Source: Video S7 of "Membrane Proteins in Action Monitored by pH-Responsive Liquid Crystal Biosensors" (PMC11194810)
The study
The authors place purple membrane patches, 2D crystals of the light-driven proton pump bacteriorhodopsin in native archaeal lipids, on a pH-sensitive liquid crystal (LC) thin film, and test whether the film can report the protein's activity. No living cells are filmed.

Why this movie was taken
It tests a simplified sensor, UV-treated 5CB LC held in a copper TEM grid on silane-coated glass, in a high-pH buffer (pH 7.7, PBS diluted 10 times, 150 mM KCl) with 25 µg/mL purple membranes under full-power microscope lamp light (about 2 mW/cm2), which also drives the pump. Single panel: transmission polarizing microscopy, crossed polarizers, no fluorescent marker. Brightness and colour report LC alignment: dark means molecules perpendicular to the water interface (higher pH), bright or coloured means parallel or tilted (lower pH). Patches can lie either side up. 3 frames per minute, 60 frames, so about 20 min. Scale bar 25 µm.

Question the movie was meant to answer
Does the film's appearance change during illumination with purple membranes present, and if so where, when and how?

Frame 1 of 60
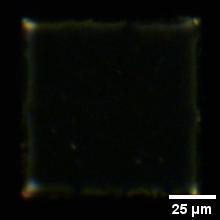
The purple membrane patches here are flat 2D crystals of bacteriorhodopsin, packed as trimers in archaeal lipid. Each protein carries a retinal that isomerizes when it absorbs light, moving one proton from the cytoplasmic to the extracellular face per photocycle. The patches are open sheets, so pumped protons can leak around the edges and into the buffer. Any signal must therefore come from protons held briefly at the membrane surface or in the thin gap against the film.

The reporter is the 5CB film. UV treatment probably gives it acidic, surfactant-like photoproducts that ionize at high pH and hold the 5CB upright at the water interface; protonation should weaken that hold. A patch with its extracellular face toward the film should acidify the interface and brighten it. The opposite orientation would make it more alkaline, which an already dark film could hardly show.

At the start, the film is in its high-pH state: almost the whole grid square is dark, so the molecules stand perpendicular to the interface. Light leaks through along the grid bars and at the corners, where the metal walls probably tilt the molecules. A few faint specks may be adsorbed membrane clumps or local defects; nothing here identifies them. No pump-driven acidification is evident yet.

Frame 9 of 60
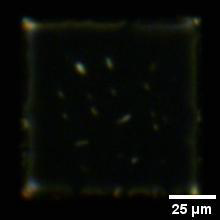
Within the first three minutes of illumination, the film reorients in small, separate domains. Bright spots appear about a minute in, scattered through the interior. One persists and grows into an elongated domain roughly 7 µm long, perhaps by fusing with a neighbour, while fainter ones come and go or drift. The 5CB between them stays dark, so the bulk buffer has not acidified past the film's switching point; a smaller fall in pH would not show.

This patchiness suits local sources: purple membranes probably sit at the interface with their extracellular face toward the film, releasing protons that neutralize the anchoring photoproducts and let the 5CB tilt. Patches are typically a micrometre or less across, so the larger domains may reflect clumps, or elastic distortion spreading beyond a patch. A photocycle takes only tens of milliseconds (PMC8664958), so the slow onset more likely reflects patch arrival or gradual protonation. Membranes adsorbing and disturbing the anchoring without pumping could look the same; this movie alone cannot exclude that.

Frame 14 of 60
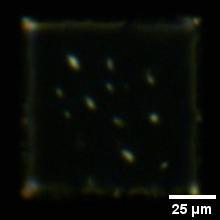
The reoriented 5CB is gathering into fewer, larger and brighter domains over these 100 seconds, partly by fusion, which strengthens the earlier suggestion. A faint pair left of centre joins into one brighter domain within about 40 seconds, and two in the upper right meet as a kinked shape, then settle into one. The largest domains now reach roughly 10 µm. Their distorted 5CB probably attracts neighbours elastically, carrying any bound membrane clumps together.

Growth therefore need not mean faster pumping: pooled patches could enlarge a signal without more protons per protein. Losses occur too. The lower-left domain, one of the brighter ones, vanishes between frames 13 and 14, and in the same step a faint smudge appears at the grid bar about 7 µm away, so the wall's distorted 5CB may have captured it. A central domain also disappears between frames 11 and 12, and a weaker one emerges near that site with a different long axis, so local alignment can relax and reform. The 5CB between domains stays dark, still favouring local perturbation over bulk acidification, though not proving proton release.

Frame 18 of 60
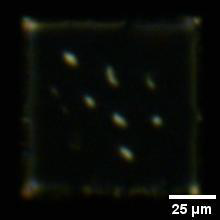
The tilted 5CB keeps consolidating over these 80 seconds, from about eleven distinct domains to seven, but the film also shows that each site can switch its alignment. In the upper centre, two neighbouring domains fade almost to darkness over 40 seconds. A faint streak then forms between them, and within one 20-second step it becomes a single bright domain roughly 12 µm long. The pair probably fused, but the dark phase means either that the 5CB briefly returned upright or that its tilt swung into line with a polarizer; brightness alone cannot separate these. The abrupt recovery suggests a cooperative anchoring switch more than slow patch accumulation.

The central domain brightens and enlarges without visibly absorbing a neighbour, so fusion is not the only route to growth. Continued proton release there could explain it, as could more membrane binding. Elsewhere the two weak left domains fade. A small lower-right domain drifts about 4 µm toward the nearest grid bar, then disappears by frame 18. The bar's distorted 5CB may have drawn it in, though return to upright or patch detachment would look the same. The surrounding 5CB remains dark.

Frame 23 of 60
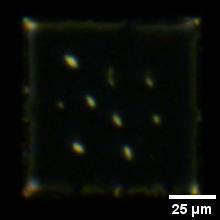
The 5CB film now balances new local tilting against relaxation instead of simply consolidating. In the lower left, a smudge that had lingered near darkness becomes a distinct bright domain within one 20-second step (frames 20 to 21), then persists. This second abrupt brightening fits a cooperative anchoring switch, with the 5CB tilting once enough protons or bound membrane have built up, though an in-plane rotation of already tilted 5CB could look the same. A small left domain that had faded away also returns by frame 20.

Its weak neighbour is instead probably captured by the grid wall: it drifts toward the bar, is lost from view at frame 20, and a bright spot appears on the bar about 12 µm away at frame 21. The elongated upper-centre domain fades gradually to a thin, dim streak, so fusion and size do not make a domain stable. The central and lower domains swing to a steeper long axis; their narrowing may partly be a focus change, since the whole film sharpens around frames 20–21.

The bright domains stay roughly 15–25 µm apart without merging, suggesting that any elastic attraction is short-ranged. The surrounding 5CB remains dark.

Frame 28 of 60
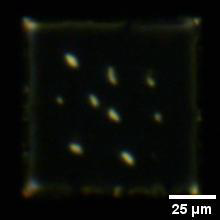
The 5CB film has stopped gaining or losing domains: all nine persist for these 100 seconds, while individual sites still change tilt and position. The upper-centre streak brightens steadily at the same place and with nearly the same outline, absorbing no neighbour. Its earlier fade was therefore reversible, which makes permanent patch detachment less likely. Purple membrane probably stayed bound while the 5CB tilt, or its direction relative to the polarizers, changed. This slow recovery also shows that brightening is not always an abrupt switch. A domain near the right edge brightens and then dims, so constant pump illumination does not give a constant local signal.

The two central domains close from about 17 to 13 µm, so my suggestion that attraction is short-ranged now looks doubtful. The lower domain enlarges, turns to a shallower axis and moves away from them, so a uniform flow cannot explain the motion; elastic forces or local flows might. The surrounding film remains dark, with no sign of bulk acidification.

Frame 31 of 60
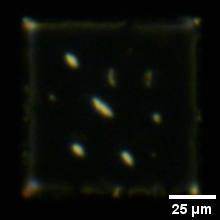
The 5CB domains fuse again: the two central ones, about 13 µm apart centre to centre, join end to end within one 20-second step. A slight notch at the junction smooths out over the next 20–40 seconds, leaving one domain roughly 15 µm long. After their slow drift, this rapid final approach fits an attraction that strengthens steeply as the distorted regions near each other, as elastic forces between particles in 5CB do (PMC6331558). The new domain is about as long as the two combined but transmits roughly a third more light. Part of that gain may come from its axis, now close to 45° from vertical, where crossed polarizers at vertical and horizontal would pass most light, so the merger need not mean more proton release.

Other sites keep fluctuating under constant light. The right-edge domain nearly vanishes, then recovers almost in place within 20 seconds, so its membrane clump probably stayed bound while the 5CB tilt changed. The upper-centre streak dims again, while the upper-right domain lengthens, dims and turns steeper. The small left domain fades as it drifts about 4 µm toward the grid bar. The surrounding film remains dark, still without bulk acidification.

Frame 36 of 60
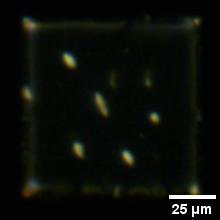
The fused central domain now rotates as a unit: over the last 60 seconds its long axis steepens by about 20°, and it dims while keeping nearly the same length. Across the film, the steepest domains are also the dimmest, notably the upper-centre streak. If the long axis follows the 5CB tilt direction and a polarizer lies near vertical, in-plane rotation would explain this dimming without a loss of protons. That makes it a stronger candidate for the earlier fades, although a return to upright is still possible.

The small left domain fades further, then disappears as a bright domain appears about 10 µm away at the grid bar within one 20-second step, growing over the next 20–40 seconds. It lights almost the same stretch of bar where a spot appeared at frame 21 and has since faded out. A repeat at one site suggests that local wall distortion captures drifting domains there, but independent reorientation at the bar could look the same. The right-edge domain brightens modestly while the upper-right one shortens and flickers with no lasting loss of light. The 5CB between domains stays dark, so the response remains local.

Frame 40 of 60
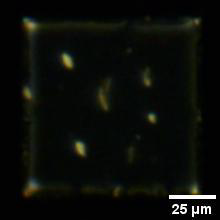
The central 5CB domain and the upper-centre streak join, but the product is dimmer than the central domain was: after closing from about 14 to 12 µm, they become one bowed domain roughly 19 µm long within one 20-second step. Its two halves lean to opposite sides of vertical. By frame 40 the lower half brightens and a darker notch separates it from the upper, so fusion here is incomplete. As in the earlier merger, the joined domain is slightly shorter than its parents combined, but its light falls by nearly a third instead of rising. Near-vertical alignment could explain that without any loss of protons.

The lower domain gives the clearest evidence yet for in-plane rotation. Bright at frame 39, it is a faint, near-vertical streak in almost the same place 20 seconds later. The membrane clump probably stayed bound while the tilt swung toward a polarizer, though partial return to upright could contribute. Meanwhile the upper-right domain lengthens and brightens, and the right-edge one shrinks slightly. The 5CB between domains stays dark, so these changes do not track pump activity in any simple way.

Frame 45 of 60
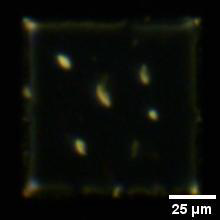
The lower 5CB domain swings through extinction, giving the strongest support so far for in-plane rotation. Bright and leaning one way at frame 39, then faint and near-vertical at frame 40, it is bright again by frame 41 but leans the other way. It then dims over frames 43–45 as it returns toward vertical, drifting about 3 µm. A simple return to upright would not predict dimness between opposite leans, so its tilt probably turned past a polarizer direction and back while the membrane clump stayed bound. A faint spot, about 9 µm from it at frame 40, can no longer be told apart from it by frame 45, after the domain shifts toward it. This small fusion could have helped turn the tilt.

The central domain fits the same rule: its lower half turns shallower and brightens sharply by frame 41, while its upper half stays a faint tail, so the two have still not aligned. The upper-left domain also turns shallower and stays bright. The neighbours do not turn together, so local torques from flow, elasticity or bound patches are likelier than a field-wide pH change. The film between them stays dark, and brightness still cannot be read as pump rate.

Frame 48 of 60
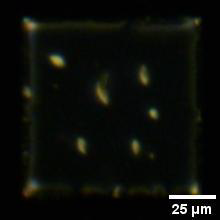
The lower 5CB domain swings back through extinction, completing a reversible cycle: nearly dark at frame 45, it brightens over the next 60 seconds in almost the same place as its axis crosses vertical to the lean it had before fading. This again favours in-plane rotation over proton loss and regain, with bound membrane probably holding the site. The lower-left domain shows the converse, dimming as it steepens, while the central domain stays bowed with its faint tail unaligned, so that fusion remains incomplete after more than two minutes.

The upper-left domain drifts about 4 µm toward the nearest grid bar and turns shallower while staying bright, perhaps drawn by the wall's distorted 5CB. A small spot about 10 µm from the lower domain shows in every frame from 46. It is not a new site: fainter flashes appeared at the same place at frames 34, 37 and 42–43. A small clump may therefore have stayed bound for minutes while its 5CB tilt flickered. The surrounding film stays dark, with no sign of bulk acidification.

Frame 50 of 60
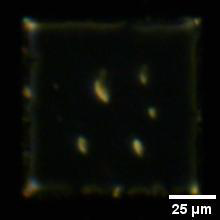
The upper-left 5CB domain goes dark at the grid wall. It drifts about 2–3 µm closer, turns closer to horizontal and dims by frame 49, then is gone 20 seconds later. The dimming fits in-plane rotation, since crossed polarizers extinguish tilt along either axis, vertical or horizontal. Rotation alone may not explain the disappearance: the wall's light leak weakens at that height and a faint speck appears on the bar, so the distorted 5CB there probably took the domain in, as it may have done with two smaller left domains earlier. Complete extinction in place or a return to upright remains possible.

The small intermittent spot vanishes by frame 49, just as its larger neighbour below centre enlarges, brightens and shifts about 1 µm toward it, which suggests fusion rather than simple loss. The upper-right domain fades sharply to a bright lower end and faint upper tail, then partly recovers, so its tilt is no longer uniform along its length. The film between domains stays dark, and these rearrangements still do not measure pumping.

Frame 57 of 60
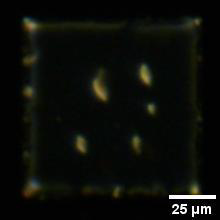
The 5CB film keeps its five interior domains for these 140 seconds, with alignment changing site by site. The lower-left domain fades to a faint, near-vertical streak at frame 52 and recovers within 20 seconds. The right-edge domain fades by frames 52–53 and is bright again by frame 55. The steady central domain rules out lamp flicker, and recovery almost in place again suggests that membrane stays bound while the tilt rotates. The upper-right domain becomes bright along its whole length as the lower domain steepens and dims, so there is no common drift in pH signal.

The captured upper-left domain seems to reappear on the wall. From frame 51 a streak brightens at the bar where it vanished, now tilted the other way from horizontal. Its 5CB probably passed through extinction and stayed pinned there, though reorientation of the wall's own 5CB could look similar. The film between domains remains dark, so about 19 minutes of illumination has produced no visible bulk acidification.

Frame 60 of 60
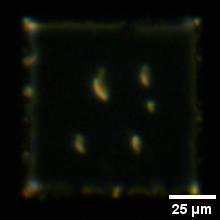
The 5CB film ends in the same patchy state: all five interior domains persist through the last minute, with no new lasting sites, fusions or visible bulk acidification. Alignment still changes independently at each site. The upper-right domain steepens and dims stepwise, the lower-left one loses about a quarter of its light along its whole length, and the lower one dims by frame 58, then recovers by frame 60. The central domain stays bright with its faint tail still unaligned. Opposite trends under one lamp again favour local in-plane rotation over a shared pH change. The wall streak also persists, consistent with pinning there.

Over 20 minutes, then, the film does respond, locally and within about a minute, and fusion builds a few long-lived domains. Proton release held beneath bound purple membranes could produce this, but so could membrane adsorption alone. Separating them would need controls such as membranes kept in the dark or with inactive bacteriorhodopsin, and illuminated film without membranes.

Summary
Bacteriorhodopsin in purple membrane patches uses light to move protons from its cytoplasmic to its extracellular face. Because the patches are open sheets, only protons held near the interface could signal locally. The 5CB film beneath reports the balance between upright anchoring (dark) and tilt (bright), probably through UV photoproducts that protonation neutralizes.

The film started upright. Within about a minute it tilted at scattered spots, and by 5 min 40 s (frame 18) seven distinct domains remained after fusions and fading. Two central domains fused at about 9 min 20 s, and the product joined a third at about 12 min 20 s, leaving a bowed domain whose halves never aligned. The total light from the film rose for about 11 minutes, then levelled off. From about 11 min, domains dimmed and brightened as their long axes turned, which suggests in-plane rotation. Domains also seemed to be captured at the grid walls, most clearly at about 6 min 40 s, 10 min 40 s and 16 min 40 s. Five interior domains remained at 19 min 40 s, while the film between them stayed dark throughout.

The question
The movie clearly answers whether, where and when the film changes. With purple membranes present under the lamp, the almost wholly dark grid square (frame 1) gains bright, micrometre-scale domains from about one minute. By frame 18 they are distinct and elongated; they then fuse, drift and change brightness through frames 36, 48 and 60. The change is local: the 5CB between domains lifts by only about one grey level in 255, which could be stray light. A dark film says that pH stayed above its switching point, not that pH was constant.

It answers only partly whether the sensor reports pumping. Local proton release could tilt the film, but so could membrane adsorption, lamp effects on the film or slow settling. In the paper's companion movie at pH 7 (Video S3), the film stays dark for eight frames before bright spots spread, and the authors report no change on adding membranes until full-power light. That argues against adsorption alone, though settling time is not excluded. No dark, pump-inactive or membrane-free control is shown here, and brightness also depends on tilt direction.

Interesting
1. Domains dim as they approach vertical and recover leaning either way (lower domain, frames 39–48). In-plane rotation could therefore mimic loss of proton signal. I am fairly confident of rotation, less so of its cause. Rotating the crossed polarizers or adding a waveplate would separate rotation from a return to upright.

2. Domains approach, fuse and seem to be captured at the wall (frames 19–21, 28–33, 36–40, 48–52). Two captures light nearly the same stretch of bar. One fusion gave about a third more light than its parents and the next nearly a third less, so neither domain size nor brightness simply measures pumping. Elastic 5CB distortion may gather membrane clumps; in other nematic films it draws particles to each other (PMC6331558) and to curved walls (PMC6155032). Fusion is well supported, but membrane transport is a guess. Fluorescently labelled membranes and passive tracer beads could distinguish cargo, elastic attraction and flow.

3. Few sites respond, and they persist under constant light. Perhaps only clumps with mostly extracellular faces toward the film hold enough protons. This is speculative, but on silica, purple membranes engineered to face one way triggered an acid-sensitive gel sooner than those facing the other (PMC11966745). Orientation-specific labels could test it, with light on/off cycles, a proton uncoupler or stronger buffer testing proton dependence. An uncoupler may have little effect on open sheets, so buffer strength would be the better test.

